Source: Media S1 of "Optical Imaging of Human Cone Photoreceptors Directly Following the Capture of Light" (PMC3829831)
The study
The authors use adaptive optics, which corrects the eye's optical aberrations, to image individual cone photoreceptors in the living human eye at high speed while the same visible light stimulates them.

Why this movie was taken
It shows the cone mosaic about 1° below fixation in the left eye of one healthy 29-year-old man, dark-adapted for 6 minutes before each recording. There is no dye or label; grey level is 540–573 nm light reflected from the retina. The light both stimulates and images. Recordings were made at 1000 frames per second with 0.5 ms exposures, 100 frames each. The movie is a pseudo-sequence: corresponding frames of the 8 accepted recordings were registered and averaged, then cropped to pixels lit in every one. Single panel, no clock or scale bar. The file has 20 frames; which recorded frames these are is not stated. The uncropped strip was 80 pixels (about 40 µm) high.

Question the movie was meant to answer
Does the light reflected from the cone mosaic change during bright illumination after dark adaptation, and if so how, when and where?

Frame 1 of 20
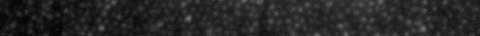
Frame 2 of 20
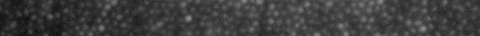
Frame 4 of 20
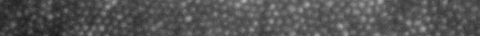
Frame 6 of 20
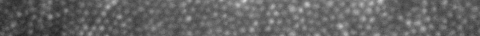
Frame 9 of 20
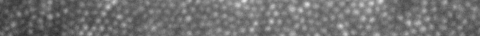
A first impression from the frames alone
The brightening runs more slowly where the strip is dimmer. Seen: the dim end is still gaining when the right half has nearly levelled; the earlier fits gave about 5.7 frames against 3.7. Cones and gaps at one place share the same pace. Established: the rate of pigment bleaching is proportional to local irradiance. Inference: the lag is what bleaching under uneven illumination predicts, and a uniformly warming lamp does not predict it. If so, one flash yields a map of rate against light level within a single retina.

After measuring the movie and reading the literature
Cones brighten more slowly toward the strip's edges
In one averaged recording of human cones under bright light, brightening takes about 40% longer at the dim left end than near the middle, and somewhat longer at the right end too. Uneven light is the likeliest cause, but the light was never measured, so this is untested.

The test that would settle the cause cannot be run: there is no map of the light, no single recording and no second movie. What follows separates what is seen from what is inferred.

When bright green light reaches dark-adapted cones, their pigment absorbs much of it; as pigment bleaches, more light returns and the mosaic brightens. The first reader noticed that this is slower where the strip is dim. That is correct. In this averaged movie of one eye, 26 of 27 cone-like peaks at the left end and 20 of 22 at the right end are slower than the middle median. Regional time constants are 5.08, 3.65 and 4.37 frames for left, middle and right, with separate bootstrap intervals. One shared curve plus noise would spread by at most 0.08 frames; 1.80 is observed.

Place matters more than pixel brightness. Cones and adjacent gaps nearly share their pace, and pixels ending at the same grey level still differ between places in all four grey bands tested. This rules out detector non-linearity. A lamp warming alike everywhere is ruled out because no single time course fits.

Pigment amount is a real rival. Rate falls with apparent density, and the left end has more. But right-end peaks have no more than the middle and are still slower, also at matched density (10 v 33 peaks, p=0.002), and position stays strong after allowing for density and spacing. Pigment may add to the left lag but does not explain both ends.

Uneven light is the likeliest main cause, about 65%. Bleaching rate is taken as proportional to light (PMC4684380), and the crop's ends may lie near the rim of the lit field in some of the eight recordings (inference). Proportionality is not shown: the black level is unknown, so the fitted power ranges from 0.69 to 1.34, and with the broad trend removed rate no longer follows brightness (r=0.18). The residual rate pattern still repeats between halves (r=0.56), so some local factor is unexplained.

The source paper reports the exponential and the spread of photosensitivity, expects regional differences from eccentricity, and quotes one illuminance. Its full text, Figures 1-5 and Table 1 show no rate against position and no treatment of uneven light. In this movie position explains 33% of peak-to-peak rate variance, and removing it takes the density-rate correlation from -0.37 to -0.19; it does not vanish. This is a modest methodological caution on known photochemistry. In the individual recordings, a slow zone caused by light should move with the light field, and one caused by the retina should stay put.

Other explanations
1. Lamp warming with one time course everywhere: rejected. One shared curve leaves residuals up to 2.2 grey levels against noise of about 0.1, and a second spatial component is present (singular value 22 v 4). A beam whose shape changes over 20 ms is not excluded; about 5%.
2. Detector or display non-linearity: rejected. Pixels of the same final grey (105-115) take 5.14 left, 3.60 middle, 4.41 right frames, and the order holds in 4 of 4 grey bands. Under 1%.
3. Retinal gradient in pigment amount: about 12% as main cause, and a likely contributor at the left. FOR: rate falls with apparent depletion depth across tiles (Spearman -0.49, p=0.005; -0.32, p=0.08 without frame 1); density alone explains 14% of peak-to-peak rate variance; left peaks have more (0.400 v 0.352) and tighter spacing (7.83 v 8.26 px). AGAINST: right peaks have slightly less than the middle (0.341) yet are slower; at matched density right v middle is 0.228 v 0.265 per frame (10 v 33 peaks, p=0.002), left v middle 0.180 v 0.265 (27 v 33, p=2e-9; overlapping density range); spacing does not predict rate (Spearman 0.10, p=0.13). Density values depend on an assumed offset of 30 grey levels.
4. Cone alignment or waveguiding changing with position: about 12%. Gaps keep nearly the same pace, but gap light contains blurred cone light, so this is weak evidence. Cone/gap brightness is not lower at the left (128.6/83.1 v 166.6/114.4), subject to the unknown offset.
5. Averaging of 8 recordings: it cannot make a slow zone unless some recordings brighten slowly there; remaining few per cent.

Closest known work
Nearest: PMC4684380 (opened at passages), single human cones by AO scanning densitometry; writes dp/dt = -(Iin/Qe)p, rate proportional to incident light, and fits the same rising exponential. Differs: scanned light, and no rate-versus-position or uneven-light map in the passages read.
PMC4510609 (opened at passages): maps human rod rhodopsin from bleaching kinetics and says these depend on actual retinal irradiance, slowed by overlying pigment. Differs: rods, autofluorescence.
PMC4959838 (opened at passages): mouse rhodopsin photosensitivity from reflectance rise; rods.
PMC7066170 (opened at passages): densitometer with an integrating sphere for uniform light; maps recovery, not bleaching rate.
PMC3829831: the source. Bedggood & Metha 2012 (IOVS) did not come up in the open search and was not read.
Left as new: only the position-dependent rate in this one averaged movie, and its effect on the density-rate correlation computed from it.

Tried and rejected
Dropping frame 1 or frames 1-2 (pattern unchanged). Density-type fit (worse: rms 1.6-1.9 v 0.7-1.1). Upper and lower halves. Model-free area and one-curve null. Grey-matched pixels. Density-matched peaks and regression with spacing. Proportionality fit (undetermined, black level unknown). Local brightness as a light meter (failed, r=0.18). Bleaching during the first exposure as source of the density-rate correlation (too small: apparent density 0.249 v 0.238).

